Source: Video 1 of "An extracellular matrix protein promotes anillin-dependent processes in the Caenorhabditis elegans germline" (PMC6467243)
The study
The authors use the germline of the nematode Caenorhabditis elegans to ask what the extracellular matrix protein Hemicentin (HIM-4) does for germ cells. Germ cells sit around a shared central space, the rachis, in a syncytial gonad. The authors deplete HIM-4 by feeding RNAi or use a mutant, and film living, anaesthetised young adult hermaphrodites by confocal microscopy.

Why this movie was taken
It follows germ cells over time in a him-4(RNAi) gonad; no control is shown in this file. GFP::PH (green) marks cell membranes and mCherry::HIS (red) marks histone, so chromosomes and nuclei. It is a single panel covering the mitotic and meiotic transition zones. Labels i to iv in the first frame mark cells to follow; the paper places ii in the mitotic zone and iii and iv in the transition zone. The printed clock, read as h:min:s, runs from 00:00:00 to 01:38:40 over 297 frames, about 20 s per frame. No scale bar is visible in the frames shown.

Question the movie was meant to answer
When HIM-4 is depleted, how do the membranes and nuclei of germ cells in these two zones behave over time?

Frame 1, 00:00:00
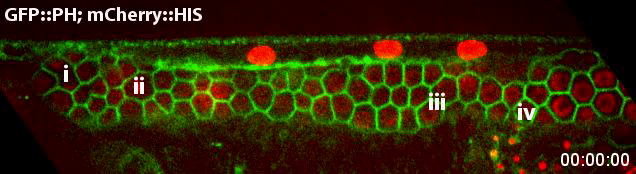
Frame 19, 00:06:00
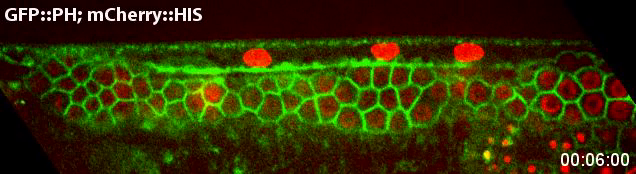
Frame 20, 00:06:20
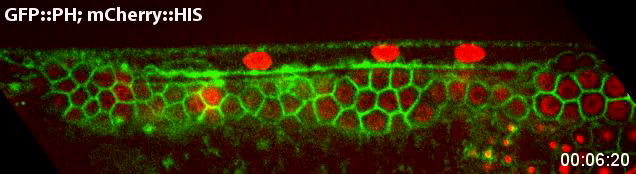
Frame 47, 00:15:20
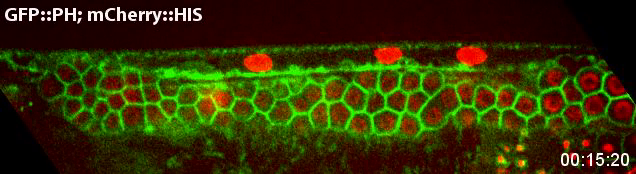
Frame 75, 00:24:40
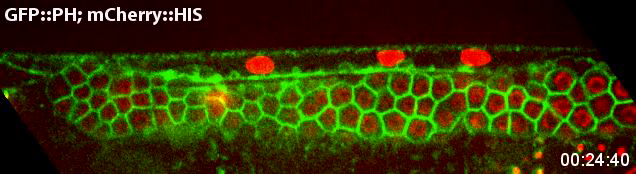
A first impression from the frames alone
Wall between two non-dividing germ cells opens and recoils within about two minutes, leaving a binucleate cell. GFP::PH separates two cells with diffuse, interphase-like histone signal until about 01:00. A gap and free-ended spur appear at 01:40, and by 03:00 one elongated compartment holds both nuclei. No wall crosses this compartment in later close-ups, while surrounding walls stay sharp. Neither nucleus was dividing, so a failed furrow cannot explain this event. Rapid recoil suggests that the partition was under tension and lost an anchor. Attributing this to HIM-4 loss is inference because the file has no control.

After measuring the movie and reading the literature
Wall between two worm germ cells opens
In a worm gonad depleted of the matrix protein hemicentin, one wall between two neighbouring germ cells that were not dividing at the time detaches at one end and disappears within about one and a half minutes, leaving two nuclei in one compartment, an event the paper itself shows as "cell iii".

Three things cannot be tested on these files: whether the two cells were sisters, whether the wall was lost through its full depth, and how often this happens in control gonads. What follows is narrower than the first reader's account.

C. elegans germ cells are open compartments around a shared core, the rachis, so a "cell wall" here is a fold of one continuous membrane. One such partition, beside label iii, is complete from 00:20 to 01:20. At 01:40 it has come away from its right-hand junction, leaving a free spur; by about 03:00 the spur has merged into a smooth outer wall. Wall signal falls from about 160 to 41, the cytoplasm level. Of 169 segmented bright walls, this is the only one to fall below half its starting signal in frames 2-12; the next lowest keeps 0.73. No wall crosses the compartment in 32 of 32 later views. Against this, sharpness drifts down slowly and a few nearby walls dim to 0.74-0.81, but there is no focus step at the break. The loss is real in this plane.

The interpretation is partly right. Neither nucleus shows condensed chromosomes, so no furrow was in progress. But the wall predates the movie, and the paper describes cleavage membranes retracting late, so an old incomplete division is not excluded. Tension with a lost anchor is not shown: mean opening is about 0.1 um/s at first, then slower, against about 1.1 um/s for published laser cuts of the rachis, and 20 s sampling hides faster motion.

A second wall, unlabelled, is lost at the right edge between about 01:18 and 01:20:40, between cells with ring-like nuclei. It lies at the image edge, so the case for loss of established walls rests on two events in one animal. V10 and V12 could not test it.

The source paper reports the event: Fig 2A shows cell iii at 0:00, 1:40, 3:40 and 1:23:00, and the text names membrane retraction and binucleation in cells iii and iv. Fig 1I shows no multinucleated control cells and about 15% after him-4 depletion; this ties HIM-4 to the outcome, not to this route. PMC6053125 argued from EdU labelling that wild-type binucleate cells arise by fusion of postmitotic cells, and a review records the old dispute between fusion and failed cytokinesis.

The finding is sound but not new. What is left is a time course, a count and one more event. Z-stacks following both cells from their last division, in control and depleted gonads, would decide.

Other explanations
1. Late regression of an old, incomplete cleavage between sisters (about 20%). For: the paper reports late cleavage-membrane retraction in about 10% of him-4(RNAi) dividing cells, and cell ii in Fig 2A is followed for 27 min from its time zero before the binucleate view. The movie starts with the wall present, so the first reader's "a failed furrow cannot explain this" is too strong. Against: diffuse nuclei, full-width wall, transition-zone position. A test needs both parent cells followed from their last division.
2. Focus shift or slanted wall (about 5%). For: one displayed plane, sharpness falling, some nearby walls dimming to 0.74-0.81. Against: only 1 of 169 walls falls below 0.7, and no wall reappears in 32 views.
3. Tension and a lost anchor (mechanism; neither shown nor excluded). Mean opening is about 0.1 um/s in the first interval, then a few hundredths of a um/s; published rachis laser cuts recoil at about 1.1 um/s (PMC6224597). The geometry differs, and 20 s sampling hides any faster start, so rapid recoil is not demonstrated.
4. Rare wild-type fusion, anaesthesia or imaging damage. Wild-type binucleate cells exist (PMC6053125), but Fig 1I shows none in the control sample. Not excluded for a single event.

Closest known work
PMC6467243 (source, opened): same cell, same event, called membrane retraction and binucleation.
PMC6053125 (opened), nearest outside paper: in wild type, binucleate germ cells first appear in or just proximal to the transition zone; 15 of 17 had EdU in only one nucleus, so they were attributed to fusion of postmitotic cells, possibly by reduction of a membrane saddle. Same: place, nuclear state, outcome. Differs: inferred from fixed tissue in the passages read, without HIM-4 loss.
PMC3707829 (review, opened): records the dispute, "occasional fusion of neighboring cells" against cytokinesis failure, in hemicentin-deficient C. elegans germ lines.
PMC6224597 (opened): laser cuts show rachis tension.
Seen as abstracts only: PMC8548275, PMC10112912, PMC11376560.
Left as new: the opening time course of one wall, the 1 of 169 count over 200 s, and one unlabelled second event.

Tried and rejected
Bleaching, duplicate frames and drift: rejected. Pure focus loss: unlikely. Cell iv as a replicate: it drifts in and out of focus early, so it was not measured. Nuclear tracking after frame 44: discarded, identity lost. V10 and V12 as control and mutant tests: not informative. In a check, target values at frames 241, 242 and 248 and the right outer wall are affected by the image edge. Not run: a whole-movie automatic count of wall losses; the 169-wall count covers frames 2-12 only.

